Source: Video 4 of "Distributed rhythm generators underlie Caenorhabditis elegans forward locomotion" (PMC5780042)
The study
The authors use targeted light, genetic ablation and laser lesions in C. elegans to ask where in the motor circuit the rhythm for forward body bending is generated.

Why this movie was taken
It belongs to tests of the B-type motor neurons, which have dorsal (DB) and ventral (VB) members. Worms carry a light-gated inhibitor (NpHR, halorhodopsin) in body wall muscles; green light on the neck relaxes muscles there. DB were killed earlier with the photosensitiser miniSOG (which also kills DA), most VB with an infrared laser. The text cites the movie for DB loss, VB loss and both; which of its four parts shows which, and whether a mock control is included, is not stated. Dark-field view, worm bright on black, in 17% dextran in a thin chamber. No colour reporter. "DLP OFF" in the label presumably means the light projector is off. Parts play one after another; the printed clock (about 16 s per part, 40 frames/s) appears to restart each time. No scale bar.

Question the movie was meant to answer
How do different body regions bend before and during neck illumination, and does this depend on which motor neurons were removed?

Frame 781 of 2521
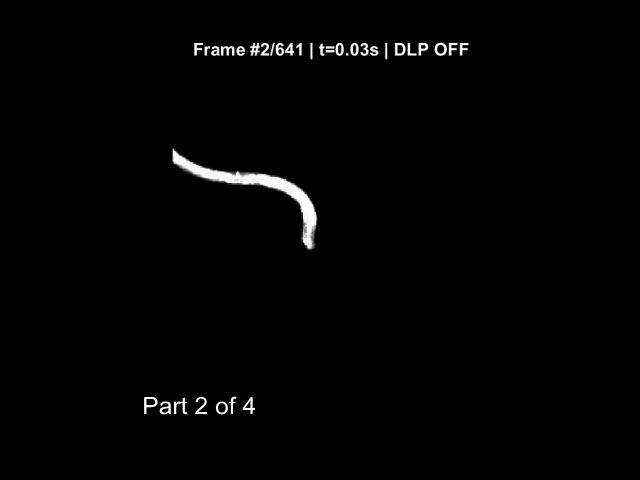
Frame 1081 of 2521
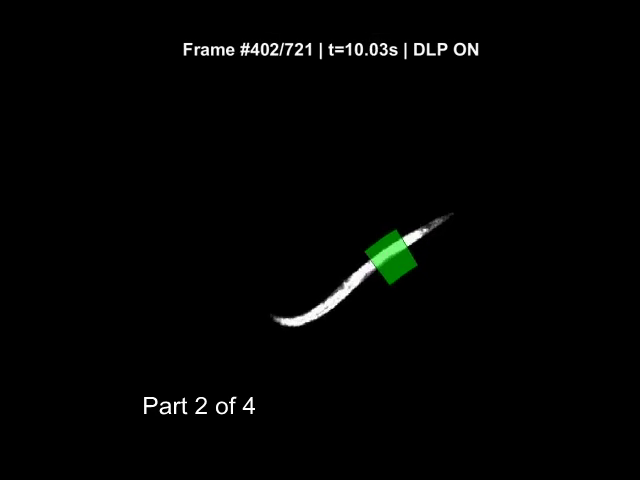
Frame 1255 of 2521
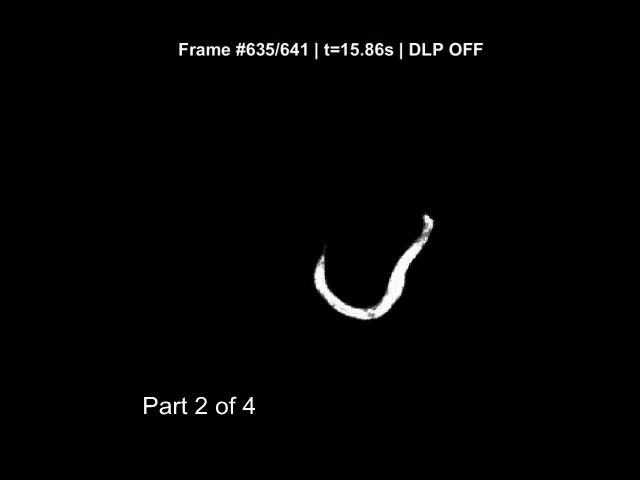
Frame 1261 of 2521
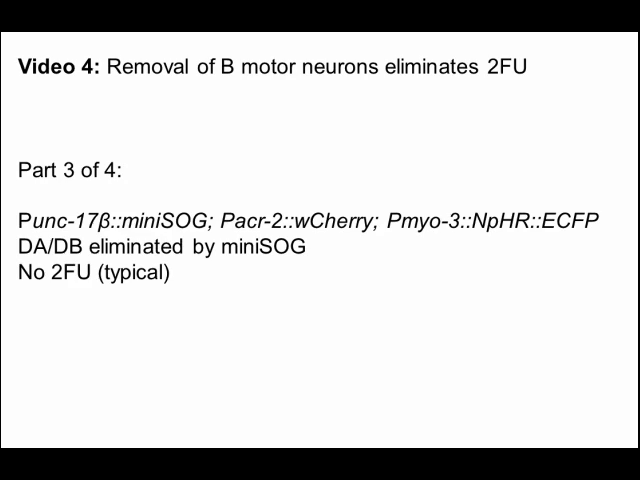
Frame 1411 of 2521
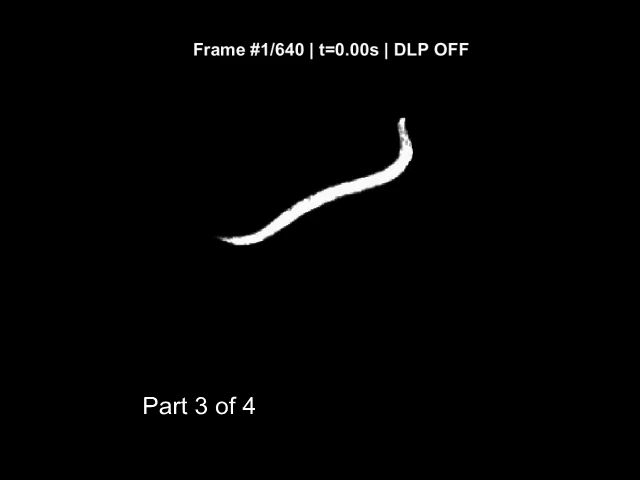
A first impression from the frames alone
A small mid-body edge mark may be the vulva; if so, the fixed tail curve is ventral and the Part 2 hairpin is dorsal. The notes treat dorsal and ventral as unidentifiable. In the close-ups, a small bump or dim patch sits near mid-body on the side toward which the tail is biased in Part 2 (clearest in frames 781, 828), and a small notch sits on that side in Part 3 (frames 1505, 1708, 1711, 1776). The vulva lies ventrally near mid-body in a worm lying on its side. If the mark is the vulva, the tail bias is ventral, as expected when dorsal exciters are lost, and the opposite hairpin in Part 2 is a deep dorsal bend made without DA/DB, pointing to AS neurons, lifted DD inhibition or surviving DB. The identification is a guess: the mark is near the resolution limit and in some Part 2 frames seems to span the body.

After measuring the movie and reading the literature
Vulva mark suggests one worm's hairpin is dorsal
A fixed mid-body mark, very likely the vulva in one worm and probably in a second, lies on the inner side of the fixed tail curve, so that curve is probably belly-side and the one deep opposite bend seen in one worm is probably a back-side bend made after its main back-bending motor neurons were killed.

First, what could not be tested: no movie or annotation says which side is ventral in these worms, and nothing here tests which neurons drove the hairpin. Everything below on 'ventral' and 'dorsal' rests on reading a mid-body mark as the vulva, a ventral opening.

The mark is real. In Part 2 it sits at 57-59% of visible length: a bump between two notches on one edge, with a dim slit running inward, which is why it sometimes seems to span the body. That edge is the rougher one in 83 of 94 frames. In Part 3 a small notch sits at 57.5-58% on one edge in 75 of 96 frames and on the other in none, though outline roughness there is nearly even and other notches exist. Of three intact worms in Video 2, two show a one-sided notch at about 55-58%. I put vulva at 0.87 for Part 2 and 0.65 for Part 3.

In 2 of 2 readable DB-ablated worms the mark is on the concave side of the fixed tail curve. None of the three Video 2 worms has such a tail bias. A ventral curl is expected after losing dorsal excitation and is what the paper says of vab-7. Against this, Fig 5A's mounted 'typical' worm has its missing dorsal cord marked inside the loop, suggesting a dorsal curl there; two other panels suggest a ventral one.

The Part 2 hairpin, one event in one worm, bends the other way from about 12.0 to 15 s, starting under neck light. The 55-70% band reaches -12.9, against -3.5 to +6.1 in the mock. The mark keeps its edge before and after, and the tail keeps its sign, so a roll is unlikely. If the mark is the vulva, this is a dorsal bend, and so large a bend past straight suggests active contraction (inference).

What it does not show is a special role for AS. Fig 5 supplement 1B has a similar opposite block in a VB-killed worm, and Part 4 has another, both on unknown sides. Deep opposite bends may simply occur when B neurons are disrupted. A reversal during the hairpin is also not excluded. AS can bias bending dorsally (PMC6173582), but surviving DB, or drive from the neck, fit too.

The paper plots both features without naming sides. What is new is the probable side in two worms and direction of one bend: modest. Original images with ventral side noted, and AS ablation added, would settle it.

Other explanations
1) Threshold or compression artefact: under 0.05 (Part 2), 0.1 (Part 3). Against: fixed body position while the worm moves.
2) Gonad, gut gap or other tissue, not vulva: 0.1 (Part 2), 0.3 (Part 3). For: notches elsewhere in Part 3 and in the mock.
3) Worm rolled, hairpin actually ventral: 0.05. Against: mark on the same edge before and after; tail positive in all 14 frames with mid-body below -4.
4) Tail curve is dorsal: 0.15 (Part 2), 0.35 (Part 3). For: Fig 5A 'typical' arrow.
5) Driver of the hairpin, none separable here: AS 0.3; surviving DB/DA 0.2; a general slow bend of worms with disrupted B neurons, spread from head and neck through muscle or neurons with altered inhibition 0.4; passive/mechanical 0.1. The third gained weight from Fig 5 supplement 1B and Part 4; the head bends the same way while the hairpin forms.

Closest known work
PMC5780042 (source; opened): nearest. Same trials, same tail coil and same block in the curvature map; cites ventral tail coiling in vab-7 (Wen et al. 2012, itself not opened). Left as new: naming the side from a body mark in 2 worms, and hence a probable dorsal direction for 1 hairpin.
PMC6173582 (Tolstenkov 2018; opened, passages): AS depolarisation biases bending dorsally; AS hyperpolarisation lets ventral muscle contract. Differs: DA/DB intact, no neck relaxation.
PMC5780044 (Gao 2018; opened, keyword passages only): A and B ablations; nothing found on coil side.
PMC4748272 (Xu & Chisholm 2016): abstract only, not opened.

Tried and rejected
Dark-pixel counts per side (Part 2): both sides pass, not used for side. Automatic internal-patch search: picked the edge, not used. Mock as positive control: detector not vulva-specific. Part 4: side unreadable. First tracing failed on short outlines; a combined run gave no output and was redone in parts. Travel direction in the hairpin: centroid moves tailward on average (-4.3 px per two kept frames) when mid-body is below -4, against +1.8 outside the hairpin, but front-half motion changes sign frame to frame and folding moves the centroid, so forward versus backward is undecided and a reversal is not excluded. Four searches for DB loss, ventral coiling or miniSOG ablation gave no direct report.

